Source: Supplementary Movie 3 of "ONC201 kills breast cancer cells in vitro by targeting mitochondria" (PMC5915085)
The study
The authors ask how the small molecule ONC201 acts on human breast and endometrial cancer cell lines, and whether it acts through TRAIL, a ligand for the receptors DR4 and DR5.

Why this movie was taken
It is the TRAIL comparison for the ONC201 and DMSO movies. MDA-MB-231 (MB231) cells, a human triple negative breast cancer line, were treated with recombinant GST-TRAIL (200 ng/ml) in RPMI medium with 10 mM glucose. Single-panel phase-contrast view (as described in the methods), 40x objective, 37°C, 5% CO2; no fluorescent marker. The legend gives one image every 20 min for 20 h; the methods say every 30 min for up to 20 h. The file has 59 frames, which fits 20 min better. No clock or scale bar is visible in the frames supplied.

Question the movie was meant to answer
What happens to the shape and appearance of the cells over time under this treatment?

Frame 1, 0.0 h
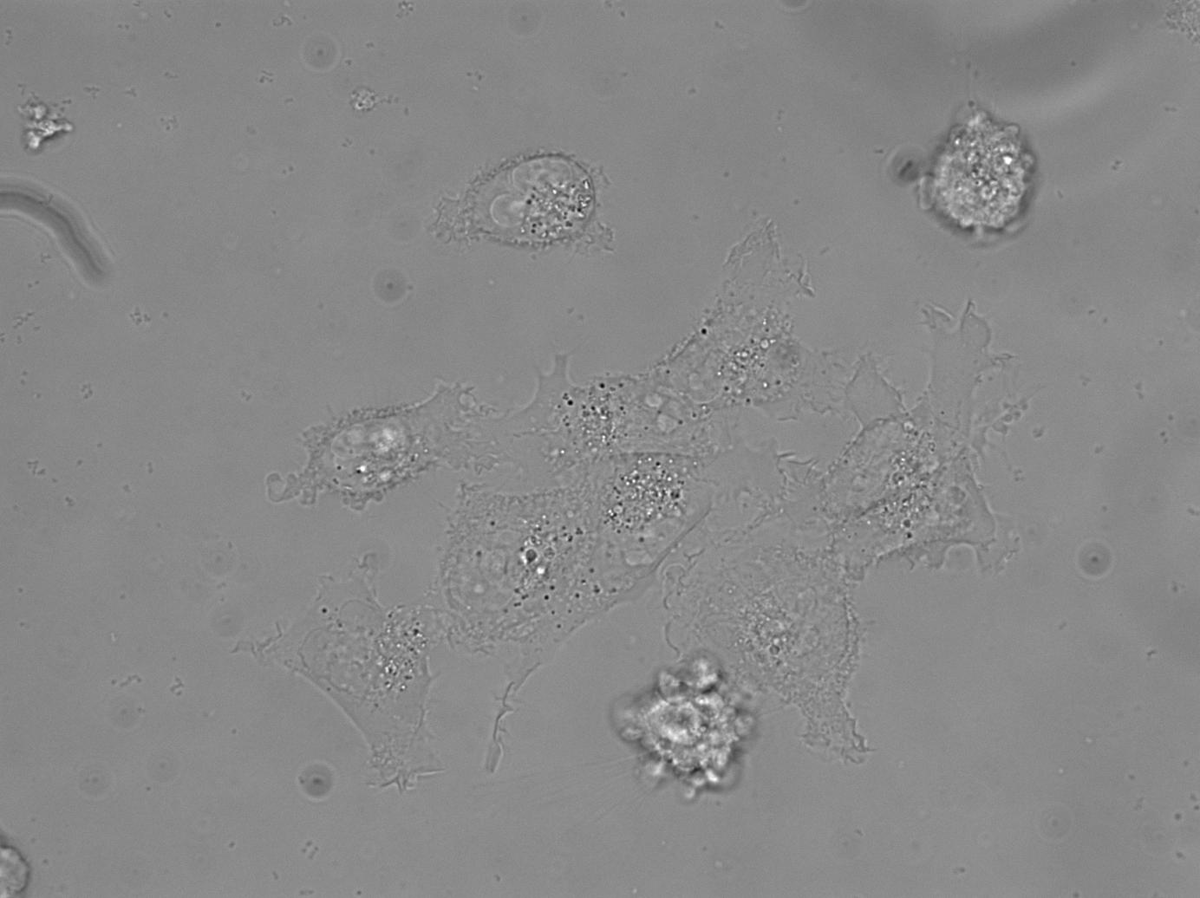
These are MDA-MB-231 cells, a mesenchymal-like breast cancer line that grips its substrate through integrin adhesions and crawls by pushing out actin-rich lamellipodia. The treatment, probably GST-TRAIL, tests their extrinsic death pathway. In other work, TRAIL clusters DR4 and DR5, which recruit FADD and caspase-8; caspase-8 then activates caspase-3, directly or through Bid and the mitochondria. Caspase-3 cleaves ROCK1, so actomyosin contracts forcefully and the membrane blebs (PMC8087448). This line is known to be TRAIL-sensitive (PMC8762273), so death within hours would be expected, though cells often differ in timing.

At the start most cells are still alive in appearance: a loosely connected group lies so flat that it gives little phase contrast, with ruffled margins, thin protrusions and a drawn-out tail showing that adhesion and cytoskeletal tension are intact. Nuclei with nucleoli are visible, and dark and bright granules, probably lipid droplets, lysosomes and other vesicles, gather beside them. A separate cell above the group is more compact and holds two large clear rounded compartments with bright bodies inside, probably two nuclei or one lobed nucleus with nucleoli rather than vacuoles. Two others are rounded and refractile, one covered in bleb-like lobes, which fits apoptosis. With no earlier frame, I cannot tell whether TRAIL caused this or they were already dying.

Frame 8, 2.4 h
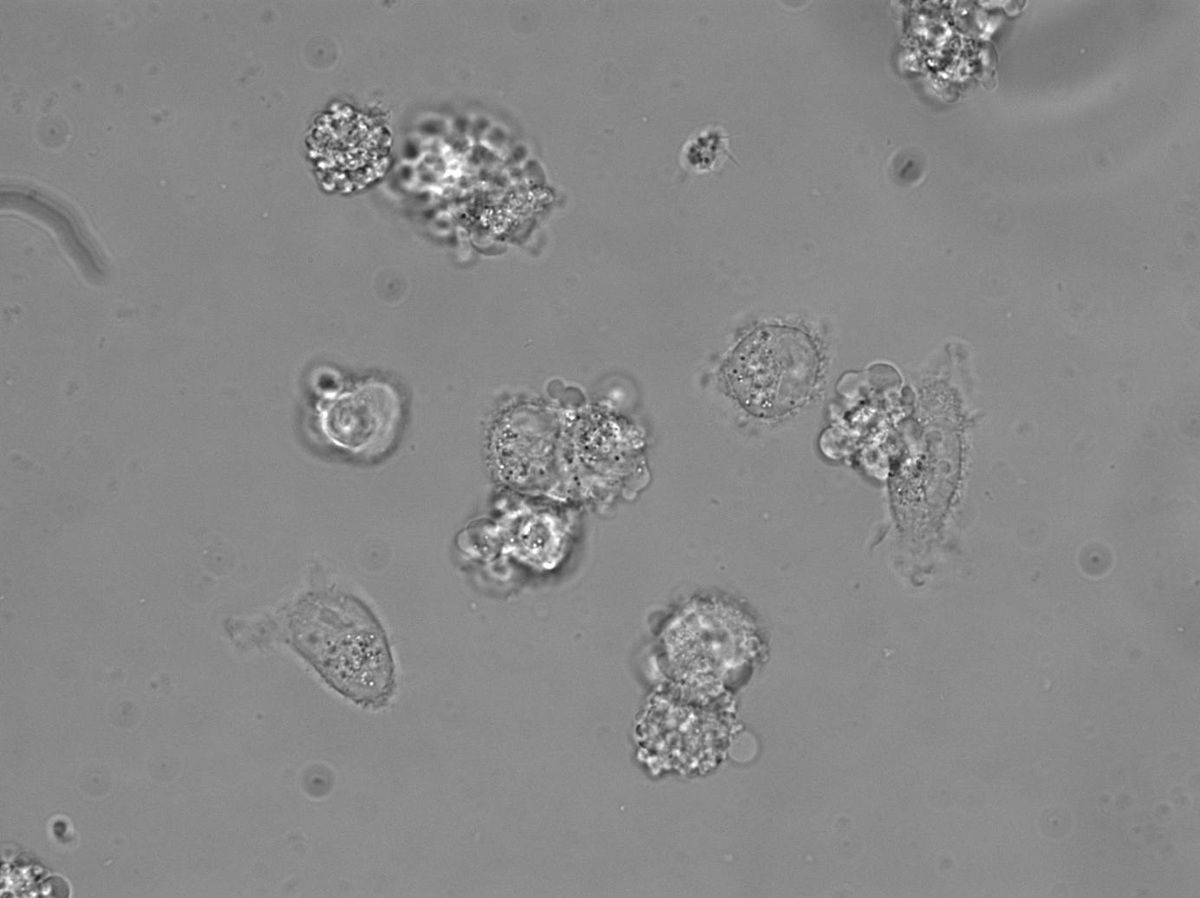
The cells are losing their grip and contracting one after another, the stepwise pattern expected when each crosses its own caspase threshold. Within 20 minutes the flat sheets pull in, and by 0.7 h several cells have rounded and pushed out large clear blebs, where the membrane probably detaches from its actin cortex under actomyosin pressure. The refractile cell at the upper edge, already suspect at the start, breaks into a cluster of lobes, which strengthens the apoptotic reading. The spread cell next to the other early refractile body rounds inside a rosette of blebs and comes to rest against it, forming the bottom pair.

Early contraction is reversible. One of the central pair blebs at 0.7 h and is flat again by 1.0 h, before the pair rounds and blebs by 2.4 h. A granular cell beside the right-hand pair blebs all round at 0.7 to 1.4 h, then relaxes into a flatter, smooth-edged cell by 2.4 h. The lower solitary cell contracts to an oval by 1.0 h, respreads into a tailed shape by 1.4 to 2.1 h, then narrows again. Blebbing alone is therefore not yet commitment to death. In the right-hand pair, one cell collapses into lobes from 2.1 h while its partner stays spread. Late cells may carry less receptor or caspase-8, or more inhibitor. The extra bodies beside the upper solitary cell drifted in.

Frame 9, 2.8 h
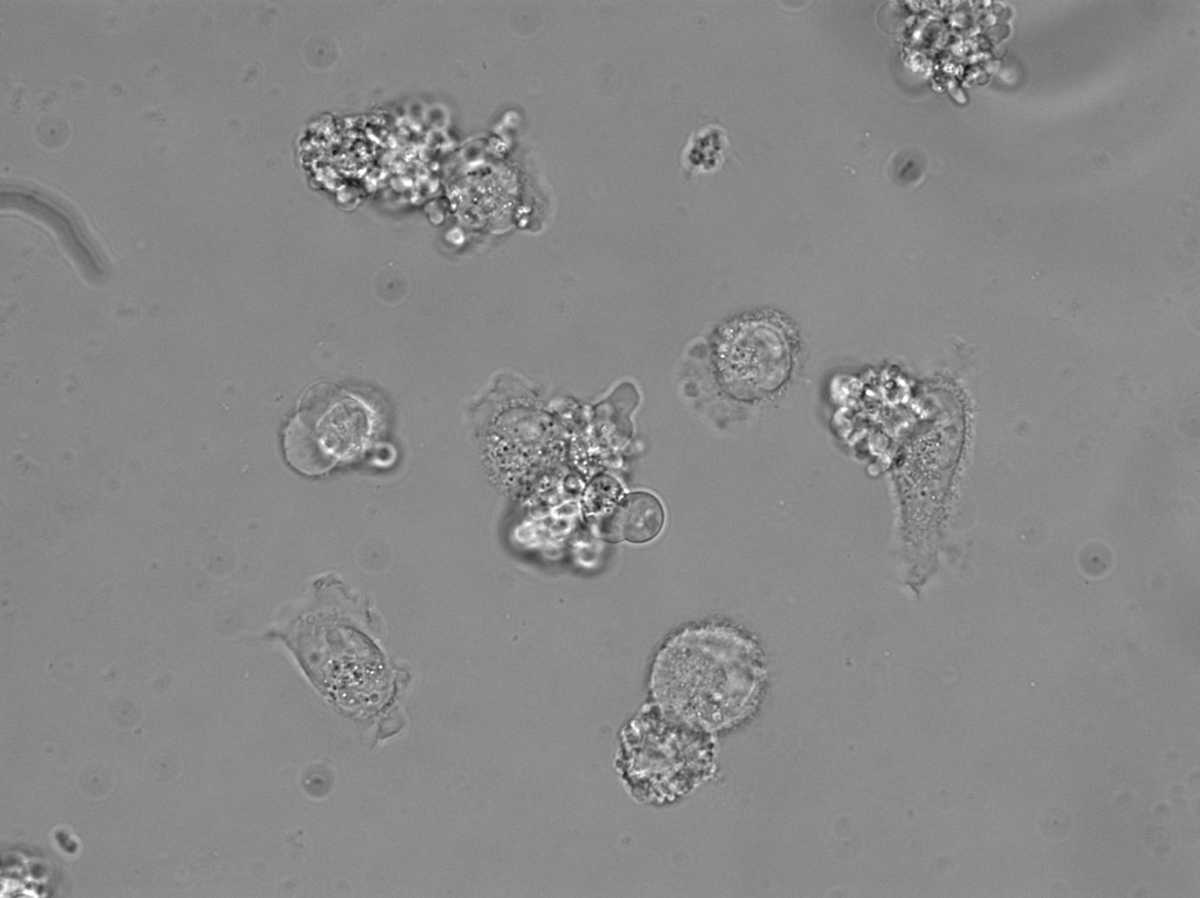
The population is separating into cells that are falling apart and cells that still control their cytoskeleton. In the central pair, one cell breaks into lobes and pushes out a long clear bleb, while its neighbour extends a thin sheet away from it. The cell below them fragments further, and two large smooth spheres now sit at its edge. Such clear blebs probably form where the cortex no longer holds the membrane and fluid flows in; whether the membrane has become permeable cannot be told without a dye.

The lower solitary cell, which had narrowed to an oval, sends out ruffled protrusions at both ends, so its earlier contraction was reversible and actin assembly still works. The upper cell of the bottom pair becomes smoother and rounder while its partner stays knobbly, probably a lull in blebbing rather than proof of recovery. Near the upper mass, a cell with a thin spread margin becomes visible as the lobed material shifts aside; it too is blebbing but still attached.

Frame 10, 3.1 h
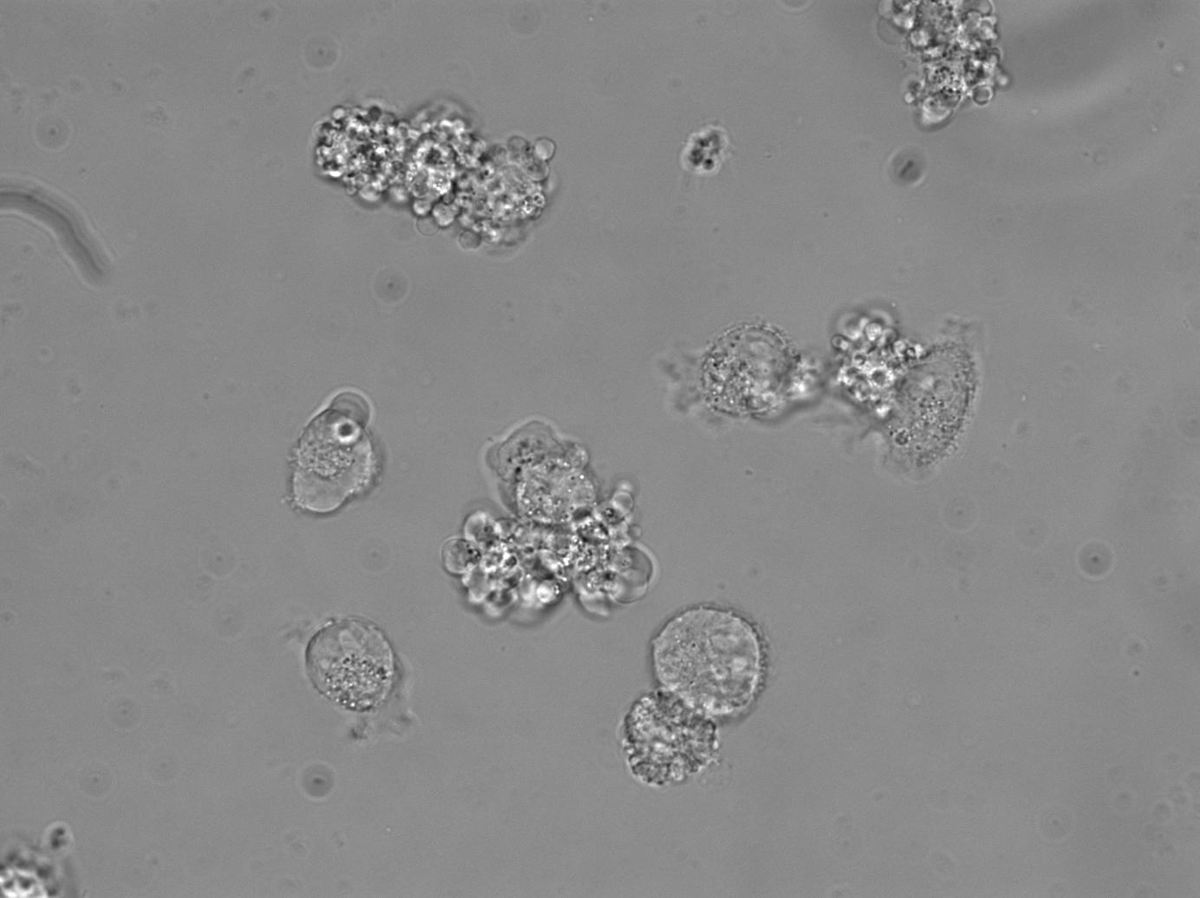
The cells that had still been spread are now contracting too, so the brief return of protrusions did not mean escape. The lower solitary cell has withdrawn both ruffled ends into a smooth oval, leaving wispy material at its edge, probably retraction fibres or membrane remnants. In the central group, the cell that had extended a thin sheet has drawn it in and rounded, with broad clear lobes at its upper side, while the fragmented mass below spreads into many blebs. The attached cell beside the upper mass has also lost most of its thin margin and become covered in blebs. This spread of rounding fits actomyosin contraction overtaking adhesion as more cells activate caspases, though no marker shows that directly.

The spread partner in the right-hand pair has pulled in its long tail but keeps a broad, curved margin; ordinary crawling could do this as well as early contraction. The bottom pair barely changes, so timing still differs between cells.

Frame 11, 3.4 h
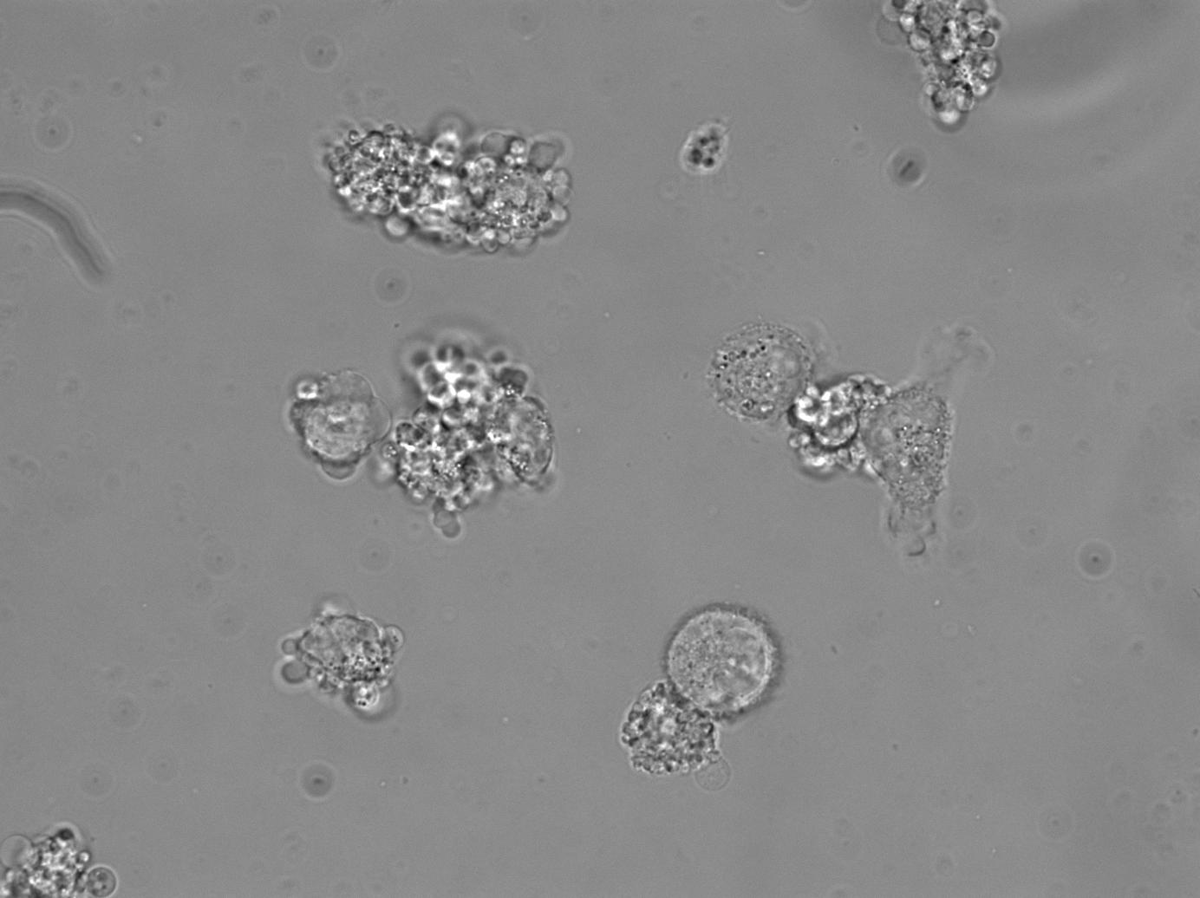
The death programme has now reached the lower solitary cell: its smooth oval body carries several clear blebs around its edge. It rounded first and blebbed within the next 20 minutes, as expected if actomyosin tension keeps rising after adhesions release, probably through caspase-cleaved ROCK1. The solitary cell beside the central group changes from an elongated body with broad clear ends to a rounder one; clear domes still cover its upper side and the side facing the group, and a new bulge sits at its lower end. Its cortex is probably detached over wide stretches, though rolling could also move the domes.

The fragmented central mass has shifted and turned, with a smoother cell now at its side, suggesting weak anchorage. In the right-hand group, the rounded cell has lost its wispy fringe, but the spread cell pushes thin sheets out at both ends. That favours crawling over early contraction as the reason its tail withdrew earlier; its actin and adhesions still work. In the bottom pair, the upper cell is almost a perfect sphere, while its knobbly partner has a single clear bleb.

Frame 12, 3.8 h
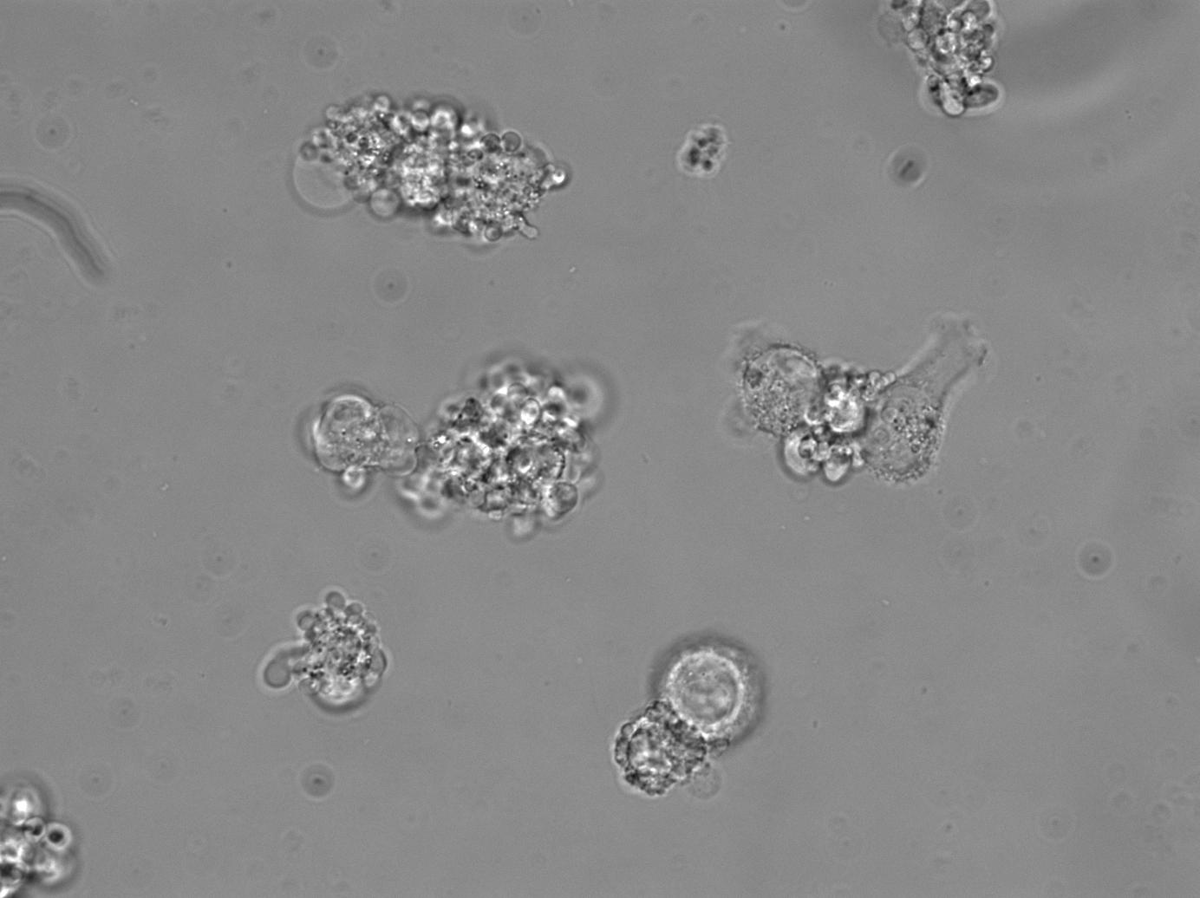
The gap between dying and surviving cells widens. In the central mass, the smoother cell at its side can no longer be made out as a separate outline; lobes now cover that region, so it has either fragmented or been covered as the mass turned. The lower solitary cell has gone from an oval with a few blebs to a tighter cluster of lobes with one long clear bleb, consistent with continued contraction and a failing cortex. A large clear sphere now swells at one end of the upper mass, perhaps where membrane has lost cortical support.

In the right-hand group, the spread cell has withdrawn its lower sheet and enlarged the opposite one, a front-and-rear polarity that fits active crawling. The granular cell across the lobed remains now shows faint thin sheets at its free side, so its actin machinery probably still works too. In the bottom pair, the smooth sphere looks smaller with a broader halo, but a focus change could explain this.

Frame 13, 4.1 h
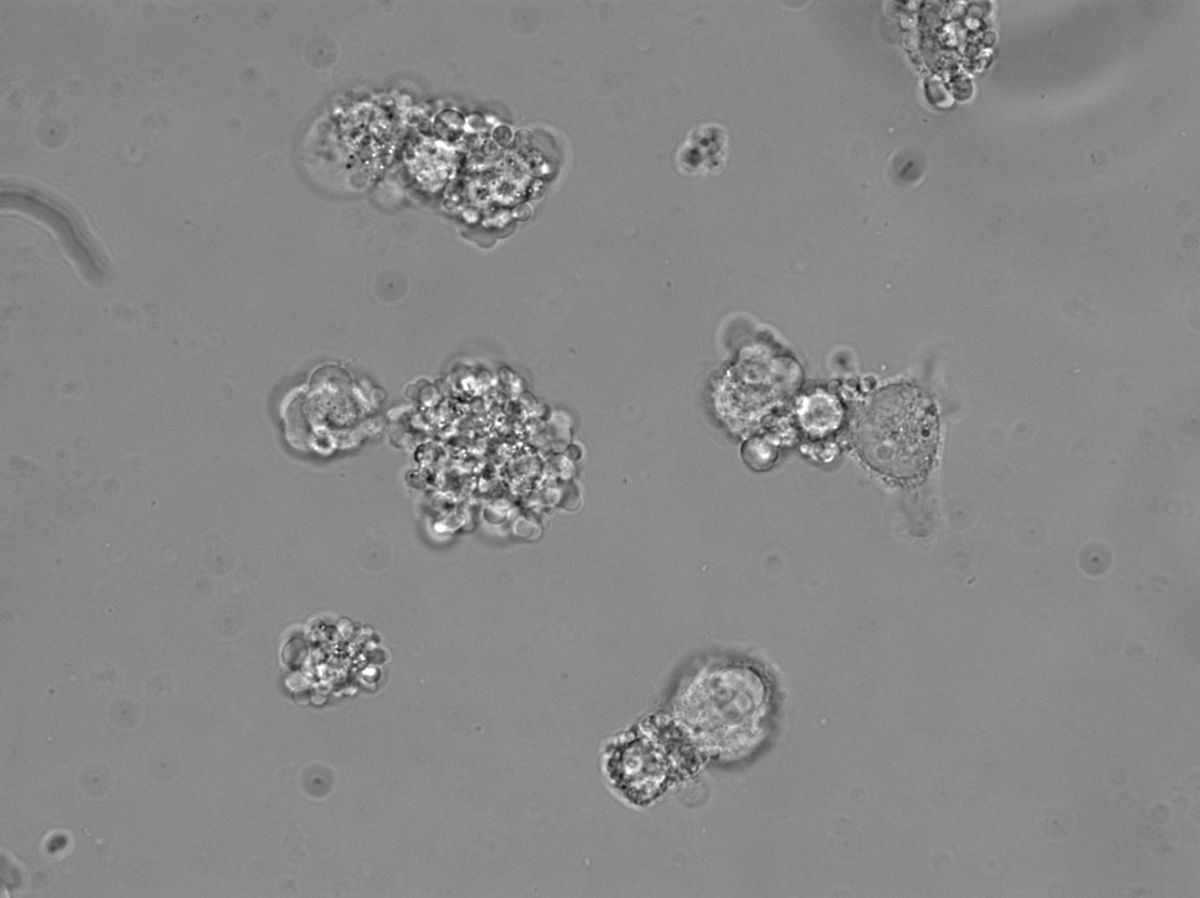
The granular cell in the right-hand group has started blebbing again: within 20 minutes it has withdrawn its faint sheets, rounded and pushed out large clear blebs. It had blebbed in the first hour and a half and then relaxed, so its working actin at 3.8 h was a lull and gave no lasting protection. An early contraction that stayed below the point of commitment, followed by stronger caspase activity, would fit. Its crawling neighbour has pulled in the broad upper sheet and become compact, leaving a thin wisp at the opposite end. This could be a change of crawling direction or the start of contraction; it has no obvious large blebs yet.

In the bottom pair, the smooth sphere has become a broader, less refractile oval with internal structure showing and a faint fringe. It may be relaxing and partly respreading, or swelling as its membrane fails; focus may contribute.

The lower solitary cell has lost its long bleb, by retraction or shedding, and is now a compact cluster of lobes. At the end of the upper mass that drifted in, the distinct sphere has merged into a broad pale outline around the granular end cell, whose bright lobes are fading. That cell may be swelling and losing density, although it also lies partly out of focus.

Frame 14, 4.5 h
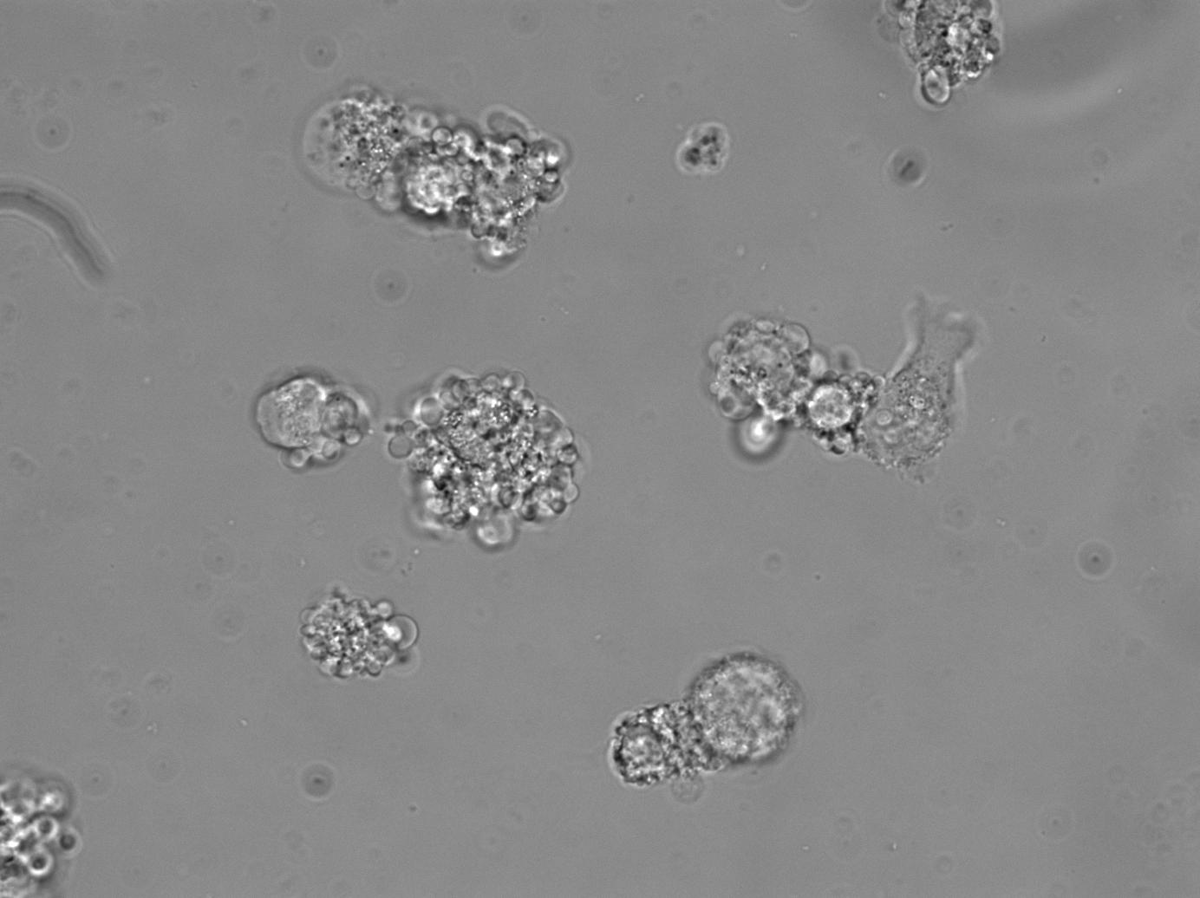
The spread cell in the right-hand group has turned rather than started to die. It has withdrawn the thin wisp at its lower end and pushed a broad, forked sheet out at the opposite side, so its compact shape at 4.1 h was probably a pause while its front and rear swapped. Its actin assembly and adhesions still work, even beside dying neighbours.

The granular cell next to it has gone the other way: its few large clear blebs have given way to many smaller lobes around a rounded body, as expected if contraction continues and blebs keep forming and retracting. The solitary cell beside the central mass now has a smooth side, with blebs gathered opposite, so its cortex is probably failing only locally. The lower solitary cell pushes out a new clear bleb.

In the bottom pair, the upper cell is a clean sphere again without its fringe, which weakens the respreading idea; whether it is swelling remains unclear. A lobed cluster, probably detached and dying, has drifted in at the lower edge.

